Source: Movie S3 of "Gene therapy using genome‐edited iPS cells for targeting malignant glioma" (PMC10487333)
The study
The authors make neural stem cells from human iPS cells, give them a suicide gene (yCD-UPRT, which converts the prodrug 5-FC into the drug 5-FU), and test them as gene carriers for treating glioma in mouse brain.

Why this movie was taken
To watch tumor cells in organotypic brain slice culture with the prodrug or a control solution. Slices come from a brain transplanted with human glioma stem cells (line hG008, labelled with ffLuc, a Venus-luciferase fusion; green) together with the suicide-gene neural stem cells (labelled with hKO1, an orange fluorescent protein; red). Slices received 5-FC or PBS (control). The first and last frames show different fields, so the two treatments may be shown one after the other; which comes first is not known from the material given. The first frame is stamped T 0ms; the imaging interval and scale bar length are not stated for this movie.

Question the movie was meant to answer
How do the number, shape and movement of the green tumor cells change over time with 5-FC compared with PBS?

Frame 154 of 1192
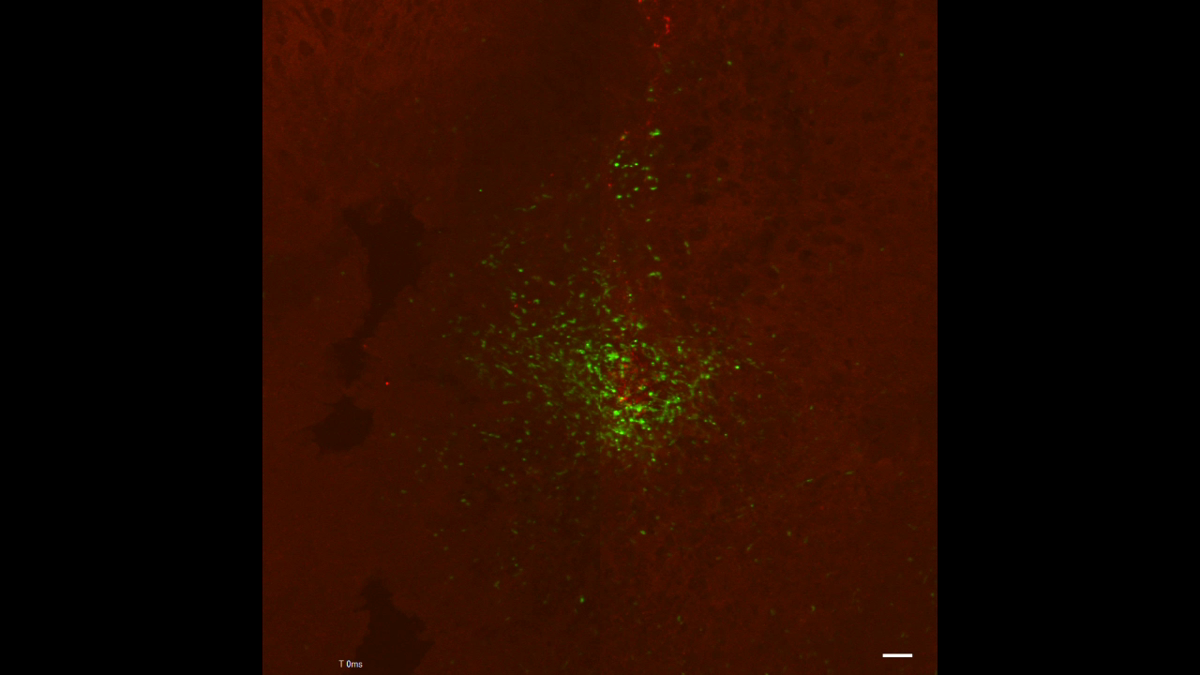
Human glioma stem cells, marked by the Venus-luciferase fusion, have colonised this living mouse brain slice, alongside hKO1-labelled neural stem cells that carry the suicide gene. The movie's opening caption labels the slice 5-FC (−), so this is the control without prodrug. At time zero the tumor is an infiltrating graft: Venus-positive cells crowd around a core containing hKO1-positive cells, then thin out into the surrounding tissue without a sharp border. Many of the outlying cells are elongated, including a few slender ones far from the core, a shape that suits migration through neuropil, though one frame cannot show movement. Both cell types also lie along a narrow strip leading away from the core, probably the injection track.

The therapy depends on this proximity. yCD in the neural stem cells converts 5-FC, harmless to most mammalian cells, into 5-FU, and UPRT speeds its conversion to 5-FUMP, leading to metabolites that block thymidylate synthesis and disrupt RNA. In other work, 5-FU diffuses into neighbouring cells, killing tumor cells that lack the gene.

Without prodrug the enzyme has no substrate to make that poison from. The tumor cells should persist and keep migrating, so this slice shows what carriers alone, imaging and slice culture do to them.

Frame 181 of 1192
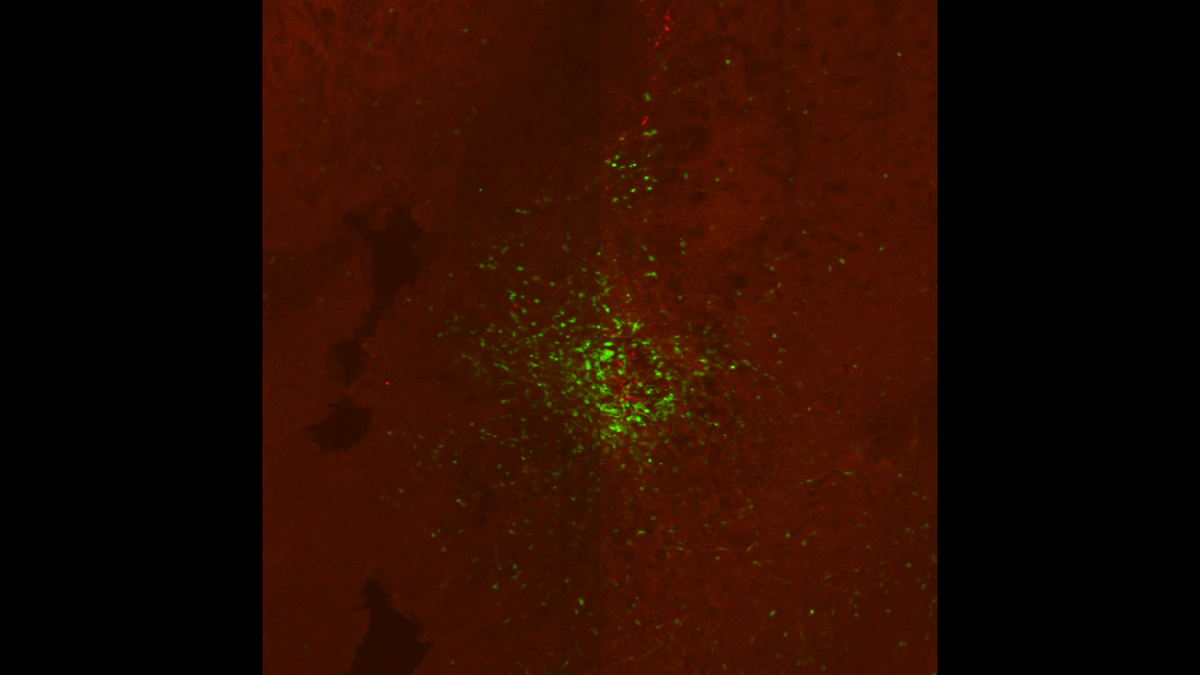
The glioma stem cells are surviving the first hours, as expected without 5-FC: the Venus-positive cells still crowd around the hKO1-positive core, and many keep their elongated form, though some outlying ones shorten. Some cells at the core's edge shift or dim, but there is no general collapse of the graft. The same graft carries a running clock in another movie of this study, which puts this interval at about 6 h.

More tumor cells now show in the tissue far from the core. They emerge gradually and over a wide area, many brightening close to where they were first faintly visible, with no advancing front from the core. This is too scattered to be explained by outward migration alone, and I see no clear divisions. Most likely these cells had already infiltrated and are coming into the focal plane as the slice settles; rising Venus levels are another possibility. The graft was therefore probably more widespread than it first appeared.

Because this slice has no prodrug, the early survival says nothing about drug action. It shows that handling and imaging have not harmed the tumor so far.

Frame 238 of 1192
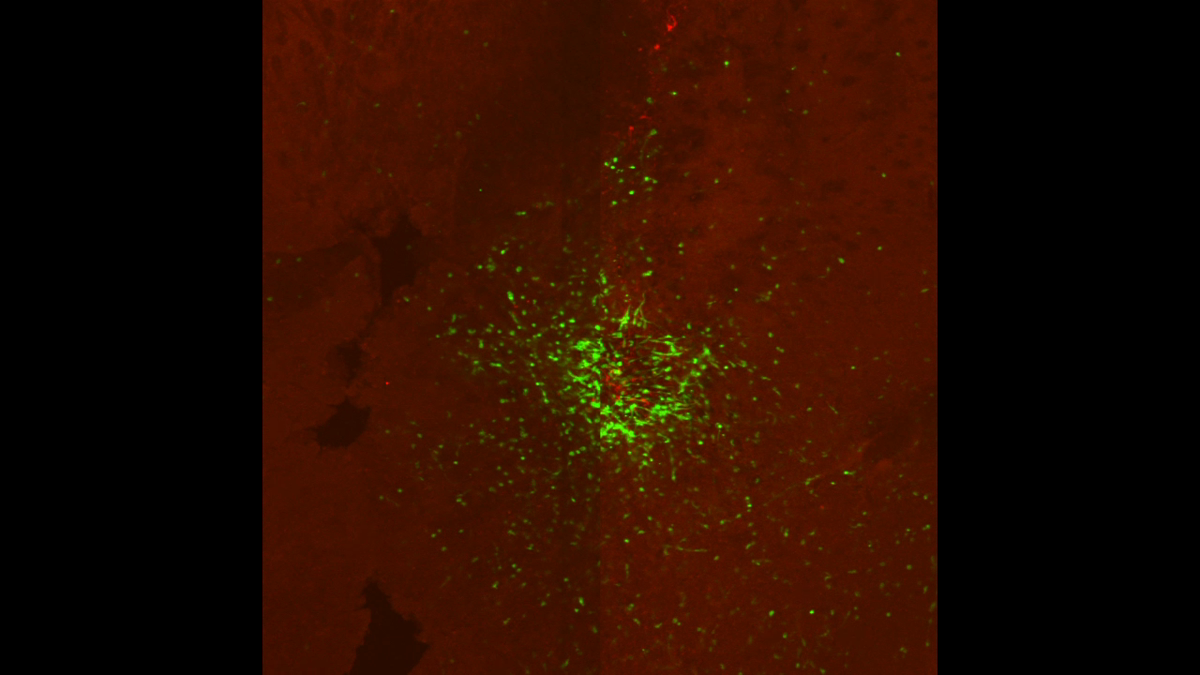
The glioma stem cells are still alive and remodelling. Around the hKO1-positive core, Venus-positive cells progressively extend long processes, most clearly along its upper margin and the side away from the tissue gaps. Such growth needs an active cytoskeleton, and it happens in the cells lying closest to the suicide-gene carriers, so the carriers without prodrug do not visibly hold them back. The hKO1-positive cells also persist and change shape, with some forming thin extensions in the core and along the probable injection track.

On the side facing the tissue gaps, many outlying tumor cells now look shorter and rounder. This could be retraction during migration, or a changed view of their processes; the image tiles meet through the core, so the contrast between sides needs caution. The Venus signal strengthens broadly, while the tissue gaps narrow. Slice flattening could explain both, so brightness alone does not show proliferation. No widespread loss has occurred about 19 h into the recording.

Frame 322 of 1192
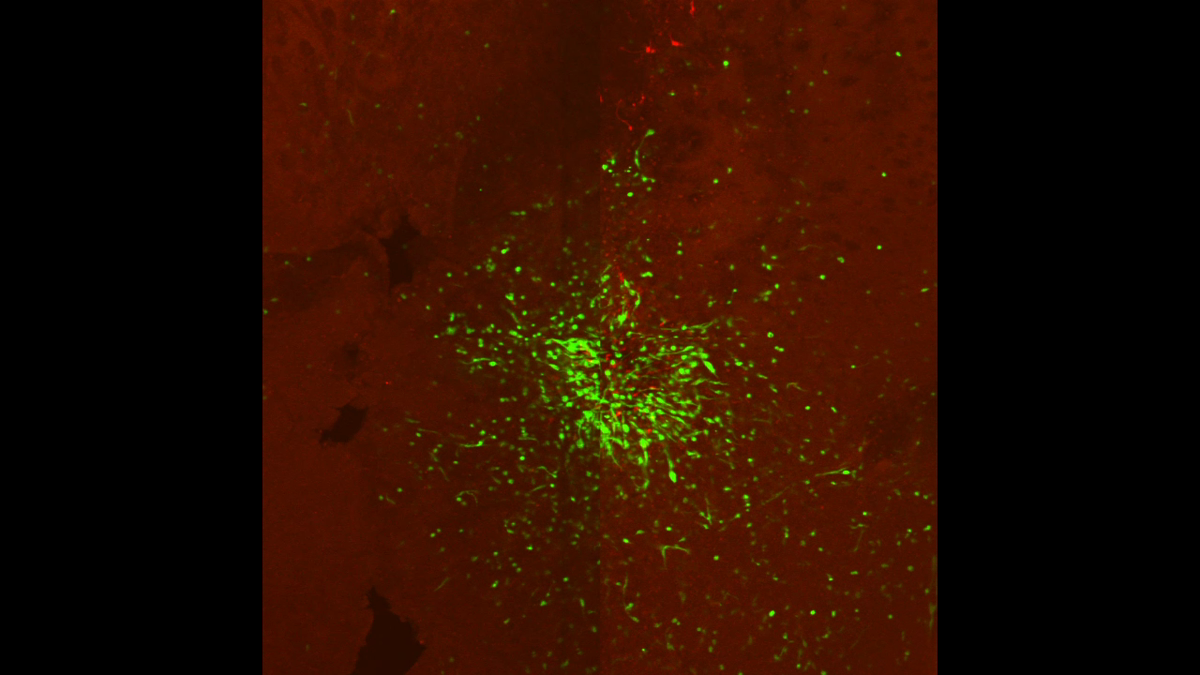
The glioma stem cells remain viable and are remodelling their processes well beyond the core. On the side facing the tissue gaps, outlying Venus-positive cells now show long, curved processes, so the shorter shapes I noted there were probably transient or a matter of focus. Below the core, one cell changes from a straight bar to a forked form, as expected if it is probing the neuropil with new branches. Yet many outlying cell bodies barely shift: a prominent cell at the core's lower edge gains a bulbous soma almost in place. Turnover is concentrated in the core, where the cell pattern is largely rearranged within 7 h, while distant cells hold most of theirs.

Inside the core, more rounded Venus-positive bodies appear among the hKO1-positive cells. These could be pre-mitotic cells, or somata entering focus; I see no clear divisions or fragmentation. The hKO1-positive cells along the probable track change position and extend thin processes, so some carriers are motile. The gaps keep narrowing, so flattening may inflate cell size, number and brightness. About 38 h without prodrug have brought no net tumor loss.

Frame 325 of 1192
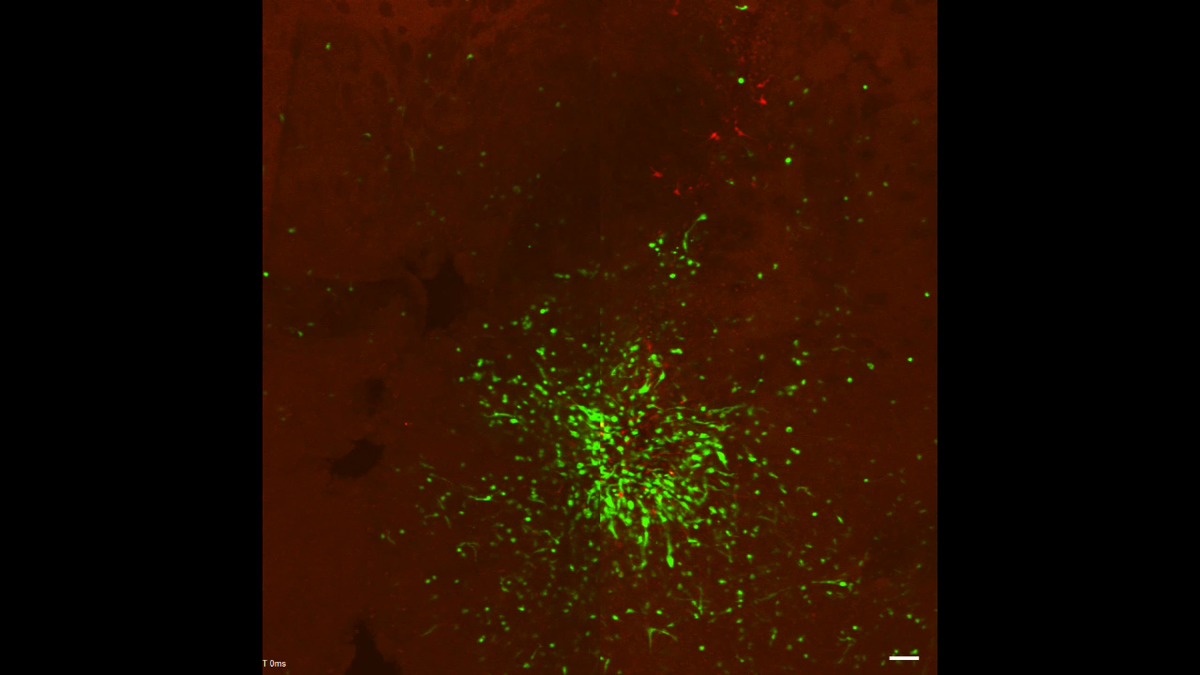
The same graft survives into a new recording, so the tumor's sudden displacement is not migration. The hooked Venus-positive cell on the track, the bulbous cell at the core's lower edge and the forked cell below it keep their relative places, while everything, tissue gaps included, turns by about 9° and shifts together. That fits a repositioned slice, and the clock again reads zero.

Outlying landmark cells keep their shapes, but they change slowly anyway. The core, where cells move most, has changed about as much as it did over 7 to 13 h of recording. That is an upper estimate, because refocusing adds to it, but hours may have passed unrecorded. The hKO1-positive carriers persist along the track and in the core, still close to tumor cells. Venus looks weaker in many outlying cells, and some core cells look rounder, but the background has also dimmed and focus may differ, so this is not evidence of death.

Why imaging stopped is not shown; a medium change is one possibility. In this slice without prodrug, the pause cannot be the addition of 5-FC.

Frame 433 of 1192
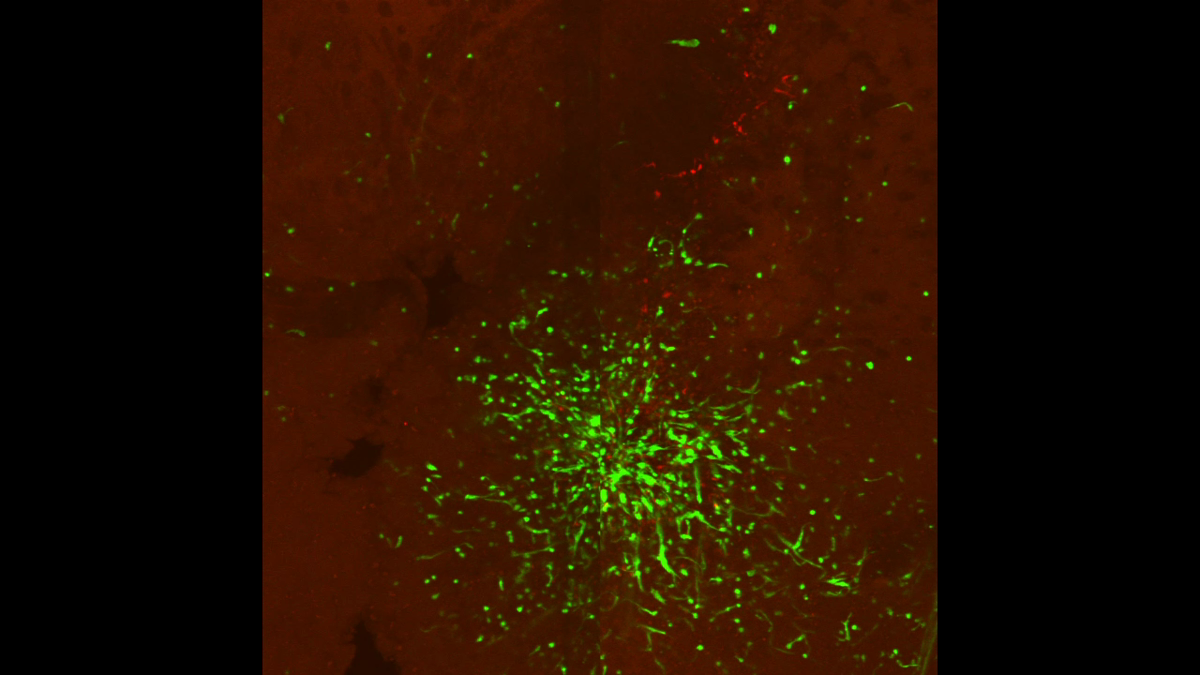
The glioma stem cells are becoming more active, extending processes and moving through the neuropil. Around the core, compact Venus-positive cells progressively give way to longer, branched ones. The bulbous cell at its lower edge thickens and elongates, and a broad forked cell develops farther out. Beside the track, a Venus-positive cell appears, briefly compacts, then stretches away from it, consistent with saltatory migration. Several rounded outlying cells stay put, as do the tissue gaps, so these changes are not slice drift.

The gaps barely narrow this time, which weakens flattening as the explanation here, although focus could still raise Venus brightness. The dimmer, rounder look at the restart was therefore probably not toxicity.

The hKO1-positive carriers also rearrange along the track, and some now lie between it and the core, so they remain motile and close to tumor cells. After about 24 h of this recording, tumor and carriers are both vigorous, as expected when yCD-UPRT has no prodrug to convert.

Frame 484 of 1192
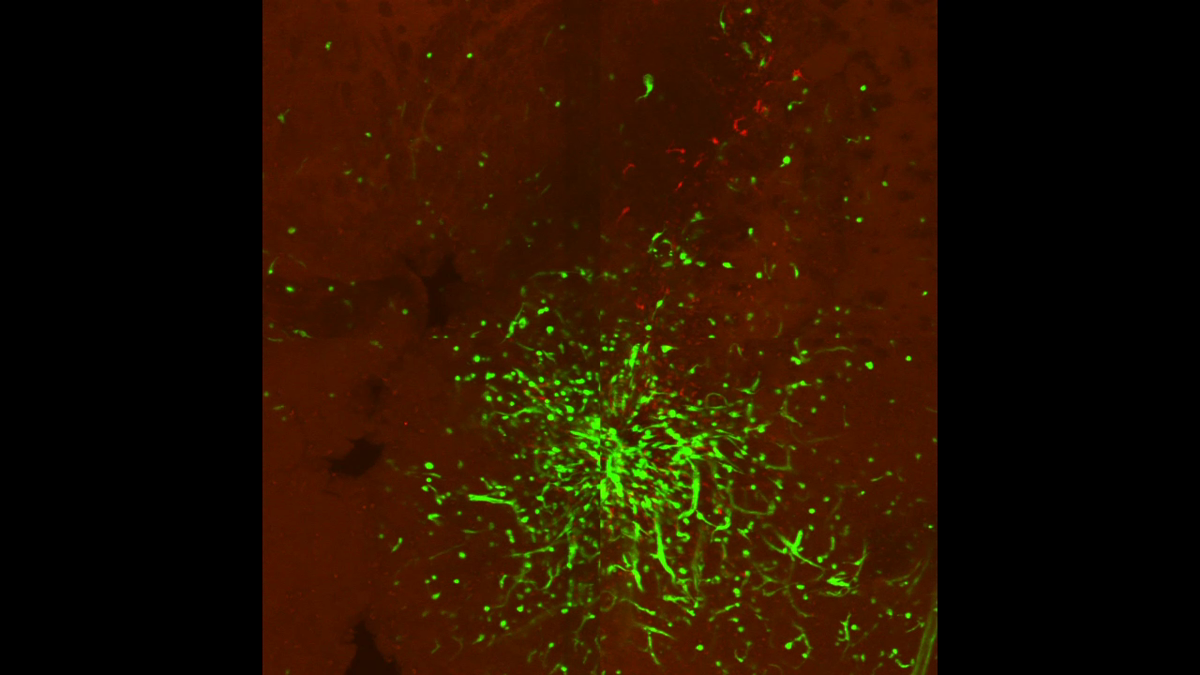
The glioma stem cells are now clearly migrating, which requires a working cytoskeleton and energy supply. The Venus-positive cell beside the track bends its process toward the core, compacts, then extends a tail in the new direction as its body follows. The tissue gaps and nearby round cells hold still, so this strengthens the saltatory migration suggested earlier and shows the cell can change course.

At the track's far end a compact cell stretches into a long, thin one, swells at its leading end, and within about 3 h separates into two bodies, probably a division. I see no rounded mitotic stage, so two cells travelling in line remain possible. In other slices hG008 cells divide several times over 144 h [PMC6503361]. A thin cell on the track's outer side shortens, rounds up and shrinks away while its neighbours stay sharp, so it either died or left the focal plane.

Some hKO1-positive carriers leave the track as separate elongated cells, several shifting toward the core. Within the core, tumor cells form thicker, radially aligned strands. The branched forms at its lower edge thicken almost in place, perhaps as cells line up along vessels, where hG008 cells often lie [PMC6503361], though focus could contribute.

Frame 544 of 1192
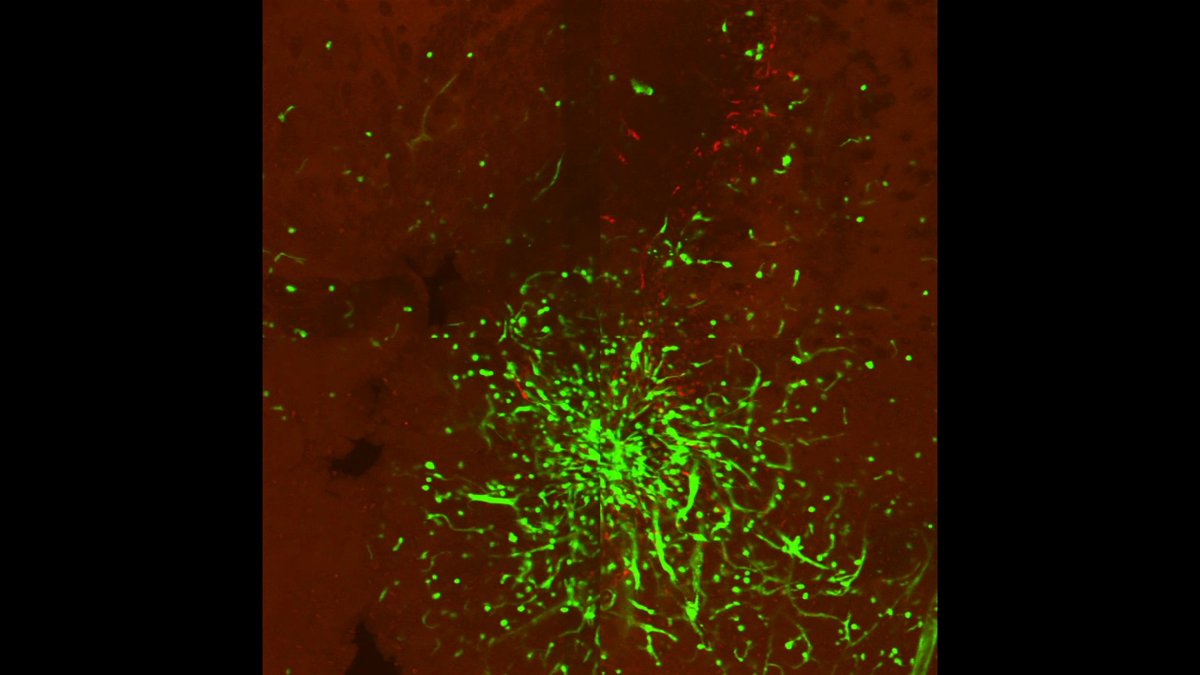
The glioma stem cells are still searching the tissue, and their migration is not steadily directed. The Venus-positive cell beside the track drops its heading toward the core, rounds up, sends a long, thin process away from the track, thickens it, and shortens again with its body shifted that way. This process-first cycle repeats the saltatory pattern and fits local probing better than a sustained pull toward the core. At the track's far end the two bodies that had just separated stay close, and a third tumor cell joins them, so that three compact cells end up touching.

The core's tumor cells also remain active: along its upper and outer margins, more slender processes fan outward, while thick forms below it broaden almost in place. A faint Y-shaped structure far from the core brightens along its length without advancing, which modestly supports cells lining vessels, though focus or autofluorescence could produce it too.

The hKO1-positive carriers keep dispersing. Several move farther from the track, and one becomes conspicuous and elongates at the core's edge facing the tissue gaps. Tumor cells next to them keep growing, so the carriers' presence alone is not toxic here.

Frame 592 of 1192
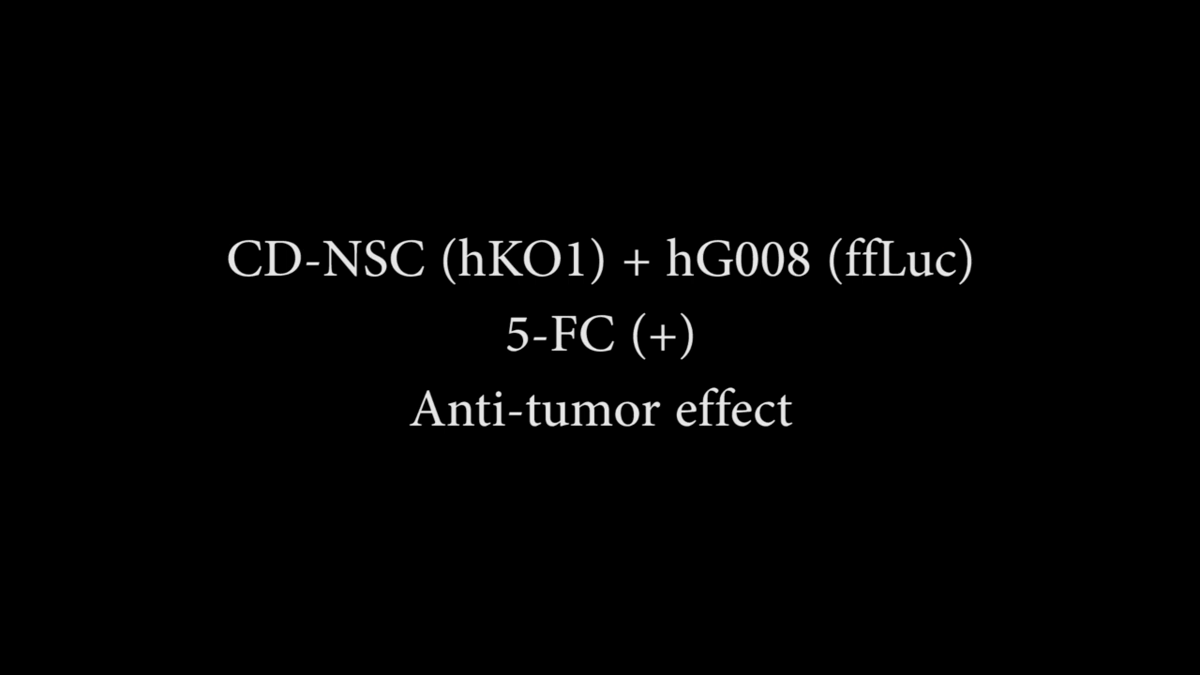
The glioma stem cells end this sequence alive and still remodelling, about 59 h into the second recording. Along the core's margin nearest the tissue gaps, Venus-positive strands become longer and thicker, while the cell beside the track sends out short processes without moving far. The hKO1-positive carriers stay motile: the conspicuous one at the core's edge comes to overlap a tumor strand, then compacts, and those beside the track change shape and position.

Over the whole second recording the Venus-positive area more than doubled and the number of distinct Venus-positive bodies rose by about a third, though focus and brightening contribute and cannot be separated from division here. In the core the cells rearranged as fast at the end as at the start. This is the 5-FC-free control, so carriers without prodrug leave tumor growth and motility intact, as expected when yCD-UPRT has nothing to convert.

A caption now announces 5-FC (+) and an anti-tumor effect, introducing the treated slice. Any 5-FC effect has yet to be seen.

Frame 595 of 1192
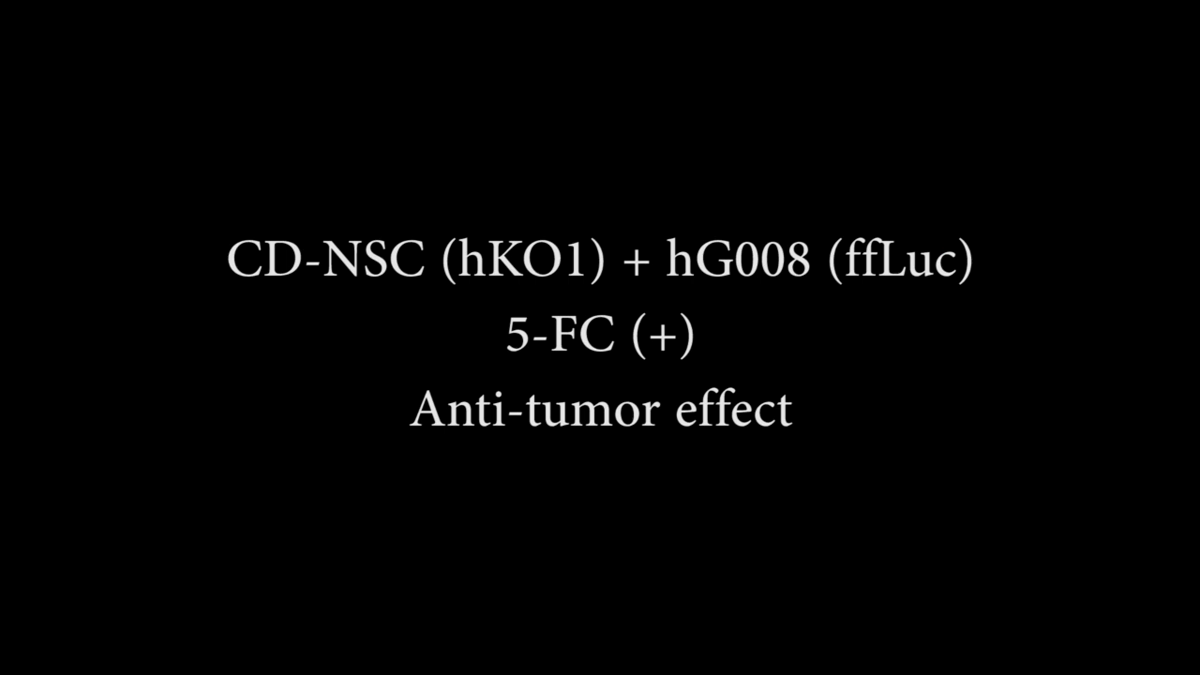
No cells are visible in this interval: the caption naming the carriers, the hG008 tumor cells and 5-FC is unchanged, so it adds no evidence on survival or killing. "Anti-tumor effect" is the authors' label, still to be tested against the tumor cells themselves. The caption also does not say when the prodrug was added.

The intended difference from the control graft is that yCD-UPRT now has a substrate, although this is a different slice. Bystander killing would predict Venus-positive cells that withdraw processes, stop their saltatory movement, round up and fragment, probably first near the hKO1-positive carriers if diffusion limits 5-FU. The carriers should also decline, since they make the drug inside themselves: in other work, yCD-UPRT neural stem cells from iPS cells lose viability as 5-FC rises [PMC10267696]. Venus loss without those shape changes would be weaker evidence, because focus or bleaching could cause it.

